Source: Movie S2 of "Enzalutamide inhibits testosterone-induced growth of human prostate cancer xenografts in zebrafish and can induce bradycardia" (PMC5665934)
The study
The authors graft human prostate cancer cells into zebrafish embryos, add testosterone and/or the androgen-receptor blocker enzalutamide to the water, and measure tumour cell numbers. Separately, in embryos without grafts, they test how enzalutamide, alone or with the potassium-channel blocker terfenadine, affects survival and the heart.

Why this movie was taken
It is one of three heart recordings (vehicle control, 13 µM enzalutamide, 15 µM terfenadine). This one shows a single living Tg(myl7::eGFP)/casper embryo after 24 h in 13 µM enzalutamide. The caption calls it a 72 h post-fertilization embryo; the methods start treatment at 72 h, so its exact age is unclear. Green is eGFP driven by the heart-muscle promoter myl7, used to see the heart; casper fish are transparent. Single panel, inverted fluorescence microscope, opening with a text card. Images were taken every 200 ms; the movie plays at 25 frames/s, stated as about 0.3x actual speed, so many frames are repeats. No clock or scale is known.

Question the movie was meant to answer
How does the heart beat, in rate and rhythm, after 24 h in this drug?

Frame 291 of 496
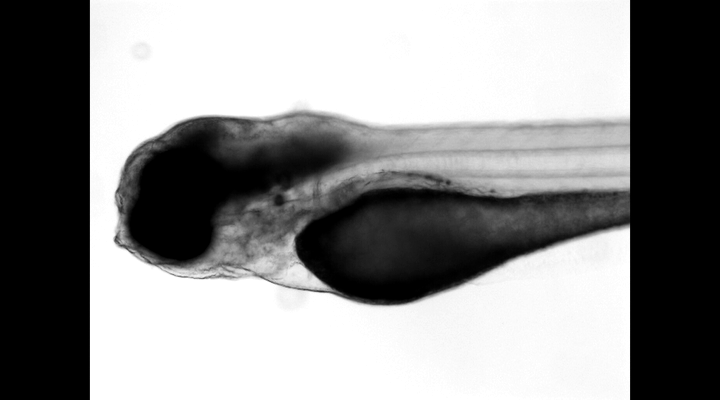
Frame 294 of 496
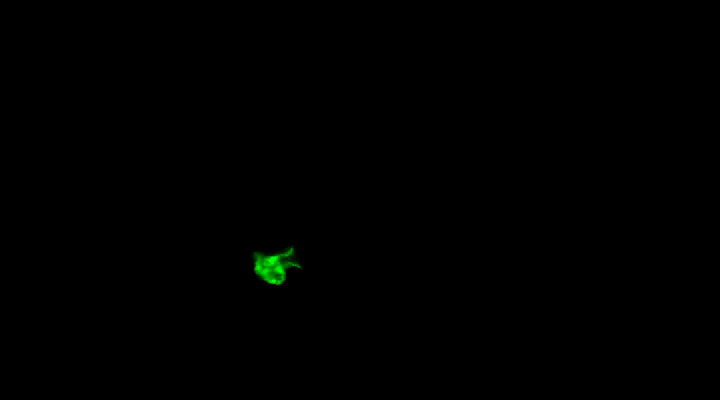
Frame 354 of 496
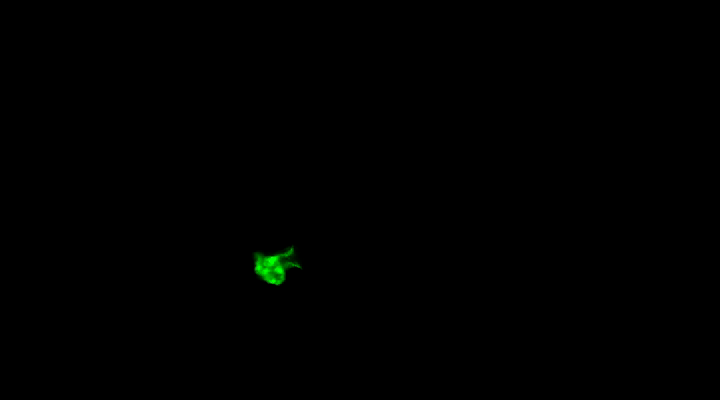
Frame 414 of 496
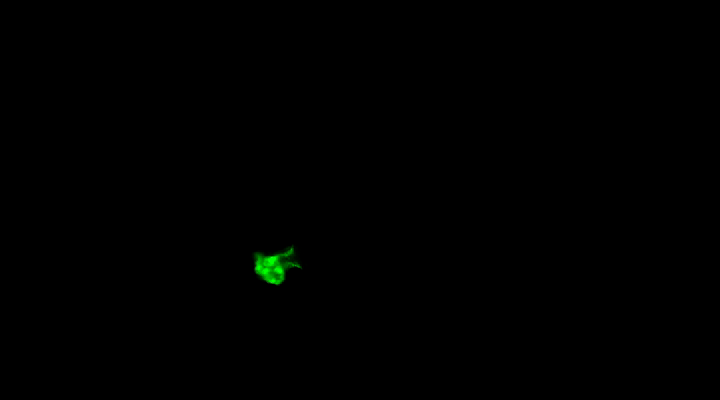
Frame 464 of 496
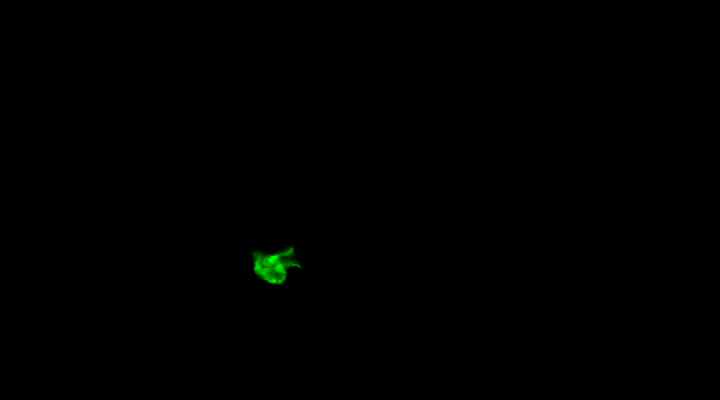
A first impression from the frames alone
Slow one-to-one beat with both chambers at rest for about half of each cycle. Seen: the atrium contracts, the ventricle fills and ejects, then both chambers barely move (about frames 314-339, 374-399 and 434-454) until the next atrial contraction. Atrial contractions begin near frames 344, 404 and 459, about 12 and 11 distinct images apart. The vehicle heart takes about five images per beat and is never still for long. At the stated 0.3x speed this is less than half the vehicle rate. Established: repolarization block in zebrafish often appears as two-to-one block, with extra atrial beats the ventricle misses. Inference: a pause with a quiet atrium fits slow pacemaker firing or failed exit from the inflow pacemaker better than ventricular refractoriness. Enzalutamide may therefore act differently from a simple ERG blocker, or general sickness may slow the pacemaker. One embryo cannot assign the cause.

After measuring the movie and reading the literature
Drugged fish heart beats slowly with long rests
In one fish embryo given enzalutamide, all six upper-chamber beats seen in full were followed by a lower-chamber beat and then a rest of about half the cycle; the one embryo given a potassium-channel blocker also rested between one-to-one beats, so the pattern does not show that enzalutamide acts differently.

What cannot be settled comes first. No movie here records voltage or calcium, so why this heart is slow is untested, and the one drug comparison available speaks against a cause special to enzalutamide.

What is seen is clear. In this one embryo the atrium contracts, the ventricle fills and contracts, and both then stay nearly still until the next atrial beat. Atrial beats begin at frames 344, 404 and 459. The fluorescent clip repeats every 11.4 distinct images; the earlier bright-field clip repeats every 13.0 and adds three more beats. All 6 of 6 fully seen atrial beats are followed by a ventricular beat, and no extra atrial beat appears. Ventricular motion occupies 5-6 images per beat, leaving rest in 48-58% of steps; a stricter threshold gives 45-51%. The rest is not absolute, since the images drift slowly. The vehicle heart takes about five images per beat, and its ventricle never falls below about 36% of peak motion.

The interpretation is half right. A quiet atrium argues against two-to-one block, and the ventricle has largely relaxed before the long pause. Slower impulse initiation is the simplest inference. Exit block, or depolarisation without contraction, cannot be excluded.

The further idea, that enzalutamide differs from a simple ERG blocker, is not supported. In the fluorescent clip of the terfenadine embryo, 4 of 4 beats are also one-to-one, with the ventricle at rest in 57% of steps. Fish with a mutant ERG channel have slow one-to-one phases, though terfenadine elsewhere gave two-to-one block in 94% of larvae. One-to-one bradycardia does not separate these mechanisms.

Rates are provisional. Methods say 200 ms per image, while captions imply 60 ms. At 60 ms this embryo beats at 77-87 per minute, below the group mean of 136. No single interval fits every clip: the terfenadine embryo takes 5.0 images per beat in bright field but 8.7 in fluorescence. Stage temperature and anaesthetic are not stated.

The paper reports and plots the bradycardia and cites this movie for it. It counted ventricular beats only, and a term search found nothing on atrial rate, conduction ratio or rest. The nearest known pattern is the schneckentempo mutant, where pacing and calcium imaging showed a pacemaker defect. What remains new is a small detail of a reported effect in a single embryo. Recording both chambers and pacing the atrium in several embryos at a controlled temperature would decide the cause.

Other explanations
(1) Two-to-one ventricular block: needs an atrial beat in the pause; 0 seen in S2. About 3%. (2) Sinoatrial exit block or depolarisation without contraction: untestable here. About 15%. (3) Delayed repolarisation slowing the beat: not excluded; zERG mutants have slow 1:1 phases, mean 111 bpm, and S3 looks alike. Against: ventricle relaxes before the pause. About 35% as a contributor, compatible with the best explanation. (4) Cooling, tricaine or sickness: Methods give 35 C and 0.2 mg/mL tricaine for counting but no stage temperature or anaesthetic for the movies. About 30% as a contributor. (5) Timing artefact: Methods say one image per 200 ms, which gives 26 bpm here; captions' 0.3x gives 60 ms. The 60 ms reading puts vehicle at about 198 and terfenadine at about 115 (GFP), closer to plotted means of 219 and 91. But S3 bright field at 60 ms gives about 200, far from 91, so no single interval fits all clips. A true 200 ms with an aliased vehicle clip is not formally excluded. The 1:1 order with rest survives any interval unless whole brief beats fall between images. (6) Repeated frames faking a rest: rejected; rest images differ and drift.

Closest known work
Nearest, opened in part: PMC4335124, schneckentempo/dlst zebrafish: severe bradycardia, each atrial contraction followed by a ventricular one; same mechanical pattern, but a mutant, with calcium imaging and pacing showing a pacemaker defect. PMC8533351 (opened in part): 10 uM terfenadine, 24 h from 3 dpf, 2:1 block in 94% of larvae, ventricle staying contracted in the missed beat; differs from S2 and from S3's GFP clip. PMC3925185 (opened in part): breakdance zERG mutants, typically 2:1 but with slow 1:1 phases. PMC10531093 (opened in part): hERG block in zebrafish gives bradycardia or 2:1 block. PMC5665934 (source, opened): the same bradycardia. PMC7266846 (abstract only): human ECG on degarelix with or without enzalutamide. Left as new: only that the enzalutamide bradycardia in this one embryo is 1:1 with a half-cycle rest. Searches found no second paper on enzalutamide and the zebrafish heart.

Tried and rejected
Repeated or spliced frames as the source of rest. Hidden mid-pause atrial beats in S2 (0 in two clips) and S3 GFP (0 in 4 cycles). Contrast of S2 with 2:1 block in S3: not seen. Image counts as a firm clock between movies: rejected, because images per beat differ between clips of the same embryo (S2 13.0 against 11.4; S3 5.0 against 8.7), so image interval or heart rate changed. Vehicle aliasing from chamber phase: inconclusive, chambers move almost in antiphase. Ejection fraction: not claimed, because chambers overlap and 1.7% of pixels are saturated. Measurements against my reading: vehicle atrium reads as resting 0.39-0.52 by the floor-relative threshold, S2 BF atrium only 0.14 by the raw one, S3 BF ventricular rest only 0.30-0.37.

